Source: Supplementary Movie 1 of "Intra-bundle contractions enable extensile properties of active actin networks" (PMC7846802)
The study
The authors build a minimal cell cortex from purified proteins, without cells. Actin (rabbit muscle) polymerizes on a fluid supported lipid bilayer. Human VASP, attached to the bilayer lipids, tethers, elongates and bundles filaments. They test what the motor non-muscle myosin II (NMMII, from human platelets) does to the network while it is still polymerizing.

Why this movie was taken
It is a close-up of one small region of a network polymerizing with 200 nM NMMII. The paper cites it with its VASP-tethered networks, though the movie's own legend does not mention VASP. Single panel, TIRF microscopy, so only actin near the bilayer is seen. Magenta is actin, of which about 10% of monomers are fluorescent; NMMII is not shown. Methods give 500 nM actin, 0.4% methylcellulose with VASP, and ATP regeneration. The printed clock is in seconds, from 300 to 810, one frame every 10 s (52 frames). Scale bar 5 µm.

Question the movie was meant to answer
How do the actin bundles and the local network architecture behave over time when NMMII is present during polymerization?

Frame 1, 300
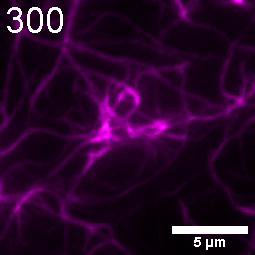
This is a minimal cortex still under construction: actin monomers polymerize into polar filaments on a fluid lipid bilayer, VASP tethers them to the lipids, speeds barbed-end growth and zips neighbours into bundles, and methylcellulose crowds them toward the surface. The legend does not name VASP, but the bundles themselves argue for it, since the paper's supplement reports no bundling with this methylcellulose alone. Non-muscle myosin II assembles into short bipolar filaments whose heads, fuelled by regenerated ATP, walk toward barbed ends. Where they bridge filaments they can slide, bend, gather or perhaps break them. In cells such activity tenses and remodels the cortex; here the question is what it does while filaments are still elongating and the tethers can drift in the membrane.

By 300 s the actin is already a connected but uneven mesh. Thin, faint strands, probably single filaments or small bundles, span several micrometres and converge on brighter nodes, where more actin is packed together. The central node joins dense, short bundles to a loop about 2 µm across. Actin filaments resist bending on that scale (persistence length about 10 µm), so something probably forced or holds that curvature. Myosin contraction would explain both loop and node, but myosin is unlabelled, and curled bundles and nodes also form in the paper's NMMII-free VASP movie, so neither is a signature of the motor; motion in coming frames should help decide.

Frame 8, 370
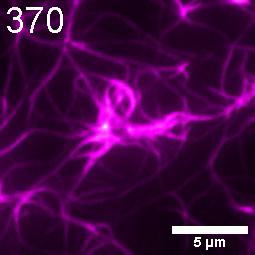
The network is gaining actin and concentrating it at existing nodes, with filament growth and gathering apparently running together. The central node brightens and thickens steadily, and bundles fan out from it like a rough aster. Its blunt side arm frays into several fingers that reach about 1 µm farther and merge with the neighbouring strand. Barbed ends in 500 nM actin should add roughly 1 µm in 70 s before monomer runs down, so elongation could account for this, although recruited or sliding filaments would look the same.

Growth alone does not readily explain the loop, whose wall thickens and shifts slightly toward the node as its opening narrows. Myosin pulling filaments inward is a plausible cause; VASP zippering is another. A thin strand near the arm also loses its continuous span, leaving a brighter, frayed end, perhaps through breakage or detachment. Most long outer strands barely move, so any contraction is still local, probably because the mesh transmits force poorly.

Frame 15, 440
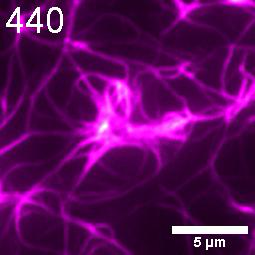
The network now shows signs of tension as well as growth. A gently curved strand reaching the central node from the left becomes two straight segments meeting at a sharp corner, where a third strand joins. Slack filaments pulled taut against a side attachment would look like this. Myosin drawing actin into the node is a plausible source, although zippering between bundles can also make straight-sided junctions.

The loop collapses progressively: its outer wall moves inward and straightens, and the opening shrinks to slits between nearly parallel bundles. The side arm compacts too, its separate fingers filling in and largely merging. This favours gathering and bundling over elongation alone, yet actin is still accumulating, as new or thickened strands now link the small forked node to the neighbouring cluster and a bundle arches below the arm.

Node positions hardly change, so force reaches some outer strands without the mesh contracting as a whole, perhaps because pulls from several sides balance.

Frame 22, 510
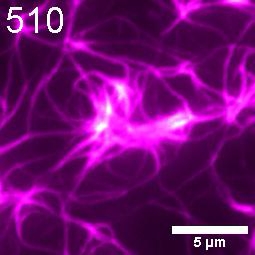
Filaments within the central aster are packing into a few dense, aligned bundles while some of its connections come apart, so the network is coarsening rather than simply filling in. The side arm's rounded tip flattens and brightens into a tapered wedge, in line with the strand joining it to the neighbouring cluster. The strand from the forked node to this tip loses its wiggle, and the fork's paired strands partly close up. Straightening supports tension, plausibly from myosin; the closing pair could equally reflect VASP zippering.

Other links give way. Between 460 and 480 s, the smooth bundle arching beneath the aster is replaced by splayed filaments, faster than the gradual packing elsewhere. A strand toward the lower-left node also loses its continuity, leaving a thicker stub on the aster. Myosin-driven breakage or sliding apart would explain both, though detachment or movement out of the TIRF layer is possible. Such losses could limit how far force travels, consistent with the nearly stationary nodes.

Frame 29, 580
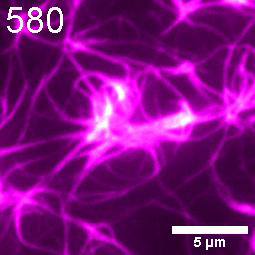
The network lets a bent connection straighten here, the clearest sign yet that its strands carry active or stored force. The strand left of the central aster keeps its sharp corner until about 530 s, softens by 540 s and is straight by 560 s, its former bend point moving roughly 0.6 µm. The side strand that held the corner follows it: its end slides along the straightening strand by a similar distance and finishes within about 0.3 µm of it. Its crosslink therefore probably slid, and may then have let go, although breakage is possible. Straightening supports the earlier reading that the corner was a pulled side attachment. Myosin could supply that tension, but elastic recoil of a bent bundle would look similar.

Links also re-form. The strand toward the lower-left node, which had faded to a stub, fills in from about 560 s and spans the gap again by 580 s, so the earlier loss was not permanent. Filament growth, or filaments settling back onto the bilayer, could restore it.

Actin is also redistributed around the aster. Its dense core extends toward the straightened strand, a previously faint curved strand above becomes a distinct bundle, and the side arm's tip thickens along its link to the forked node. The fork's paired strands close further, consistent with zippering. Most distant nodes stay put, so even this release remodels the mesh only locally.

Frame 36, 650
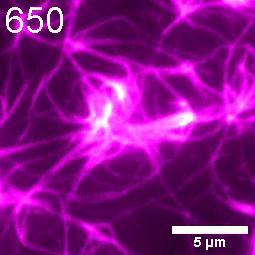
The aster is taking up slack at its edges while actin gain slows, so internal rearrangement now outweighs both growth and new long-range contraction. Total actin signal rises only about 7% over this interval, half the previous gain, as expected if free monomer is running down, although bleaching could hide some growth. A curled bundle on the aster's upper left loses its outward bulge, mostly between 600 and 630 s, and becomes a straighter strand meeting the neighbouring bundle at a sharp corner. Below the aster, a rounded hook likewise becomes a straighter bundle with an angular junction. Both suggest slack drawn taut against crosslinks, plausibly by myosin, although VASP zippering or release of stored bending could do the same.

The dense core's extension toward the lower left, noted at 580 s, did not last: it dims while actin stays concentrated in a more compact spot with short bundles radiating from it. Filaments probably slid or spread, though some could have lifted out of the TIRF layer.

Elsewhere, the stub from the upper-right node reaches a thin strand at about 620-640 s, while the loop below the lower-left node splits into separate strands. The nodes remain nearly fixed, so links are still being made and remodelled within a stable framework.

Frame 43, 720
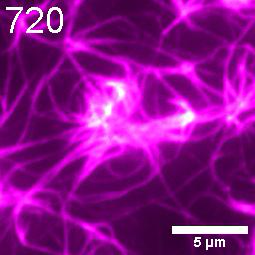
The network has nearly stopped gaining actin, and the aster is now redistributing what it has: its earlier compaction proves reversible. Total signal rises only about 3% and is almost level from 700 s, so growth can no longer explain much of the change. Monomer depletion is the likely reason, though bleaching could offset some growth. The compact lower-left core stays dense until about 670 s, then loosens into dimmer patches by 700-720 s, while a short bundle at the aster's left edge brightens until about 690 s and then fades, and the upper bundle gains a side limb and becomes a bright hook. Filaments may be sliding out of the core under myosin, or breaking or lifting out of the TIRF layer; the gradual loss makes a sudden snap less likely.

At the side arm's tip, actin gathers into a tighter spot with a short spur toward the forked node, giving it an arrowhead shape. Local pulling or VASP zippering could do this.

Below the aster, the angular junction seen at 650 s softens back into a curve, so any tension there was transient. A fainter arc that already spanned the space beside it becomes clearer and tightens into a rounder curve about 2 µm across, and a strand at the lower right bows more, as expected if slack or compression accompanies pulling. The main nodes still hold their positions, so the framework persists while bundles within it exchange and bend.

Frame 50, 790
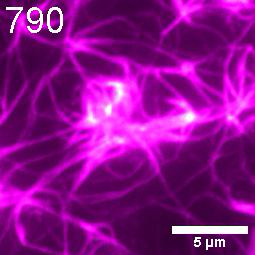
The aster re-concentrates actin at its edge while its old core keeps loosening, and it does so without net growth, since total actin signal is flat. Through 740 s the lower-left patch is a diffuse star; by 760 s the aster's edge gains a compact spot, and by 790 s a short bundle extends from it along that edge toward the top. The former core and the middle spot go on dimming over the same interval, whereas the aster as a whole loses only about 1%. Much of the actin was therefore probably moved within the aster, with filaments from the star sliding toward the edge under myosin or zippering there through VASP, although some turnover or lift-off cannot be excluded. The bright hook and a smaller middle spot persist, so the aster does not collapse to a single focus.

Slack is also taken up at the edges: the bowed strand at lower right becomes more angular, reversing its earlier bend, and a curved strand left of the aster straightens. Tension could explain both, as could elastic relaxation. The main nodes still hold, so bundles continue to reorganize within a nearly fixed framework.

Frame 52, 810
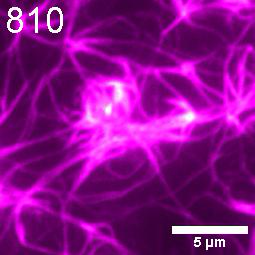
The network keeps its architecture over these last 20 s, while the aster's newest condensation weakens. The compact spot at its lower-left edge and the short bundle rising from it dim by up to about a tenth but remain visible, and actin just below the core also becomes less concentrated. Total signal falls only 1-2% and the strands stay equally sharp, so local spreading or sliding is more likely than a focus change, though bleaching may add a little. The hook, middle spot and arrowhead tip persist. Just left of the aster, small curled filaments shift, while the longer strands and main nodes hold.

Over the whole movie, actin signal rises nearly fourfold, diffuse haze included, and then levels off from about 700 s, yet bundles in the dense aster go on straightening, bending, merging and separating, and the mesh never collapses to one focus. Remodelling that outlasts growth fits myosin working locally against weak or slipping links while VASP bundles filaments. Without a myosin signal or a myosin-free control here, its share cannot be separated from VASP zippering and elastic relaxation.

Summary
In this cell-free cortex, actin elongates on a fluid bilayer while VASP tethers, elongates and bundles filaments (the legend does not name VASP, but the supplement reports no bundles without it). ATP-fuelled NMMII can slide, bend or perhaps break the filaments it bridges. At 300 s, thin strands already join bright nodes, including a central one with a loop about 2 µm across. By 440 s the nodes have gained actin, the loop has collapsed into near-parallel bundles, and the central node has become a rough aster. Some links fail at about 460-520 s; one, toward the lower-left node, is restored by 580 s. A sharply cornered strand straightens at 530-560 s while the side strand's end slides along it, which suggests a slipping crosslink. From about 600 s slack bundles straighten at the aster's edge, although one angular junction has softened again by 720 s. Actin signal, up nearly fourfold with haze included, levels off from about 700 s, probably as monomer runs down. Rearrangement continues: the dense core loosens from about 670 s and keeps dimming, while actin condenses at the aster's edge at 760-790 s and weakens by 810 s. The main nodes hardly move, so remodelling stays local. Growth dominates early; zippering, elastic relaxation and probably myosin pulling account for the later changes.

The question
The movie answers partly. It shows clearly that bundles thicken, straighten, bend, merge and separate, and that actin concentrates in an aster without collapsing the mesh. Gathering shows best between 300 and 440 s, release of a corner between 530 and 560 s, and rearrangement without net growth after 700 s. The architecture is a nearly fixed framework with continually remodelled bundles. The movie alone does not show that NMMII causes this, because the motor is unseen. The paper's other movies help. Without NMMII, VASP bundles also form nodes, loops and sharp bends, so those shapes are not proof of a motor. But bundles there mostly thicken in place: over 70 s late in that movie, with signal still rising about 6%, the bundle pattern keeps a correlation near 0.97 with itself, against about 0.86 in this aster when growth has stopped. Labelled NMMII in another movie sits at an emerging cluster. Together these favour NMMII as a driver of the late turnover, though with one field per condition this is not proof.

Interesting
1. Nodes brighten in place while the strands between them remodel. Balanced pulls, or links too weak to transmit force, could explain this. Muscle myosin II in the paper's last movie pulls actin into large asters that move and merge, so the limit is probably in how NMMII transmits force. I am confident of the pattern but unsure of its cause. Cutting single strands with a laser and tracking node recoil, at several VASP densities, would help.

2. The corner's release at 530-560 s suggests a crosslink that slides under load, which could limit how far tension spreads. I am moderately confident of sliding, because the side strand's end travels with the strand and ends close to it, but less so of what pulled. Faster two-colour imaging of VASP and actin, with and without blebbistatin (a myosin inhibitor), would test it.

3. The aster goes on rearranging after its growth stops. Its core disperses, its edge condenses, and a faint arc below it, about 3 µm wide at 440 s, tightens to about 2 µm by 740 s. Motors may disperse and assemble foci while crosslinks hold filaments bent. I am confident of the turnover; the mechanism is a guess. Labelled NMMII with simultaneous epifluorescence would show whether motors move with the foci and whether actin leaves the TIRF layer.

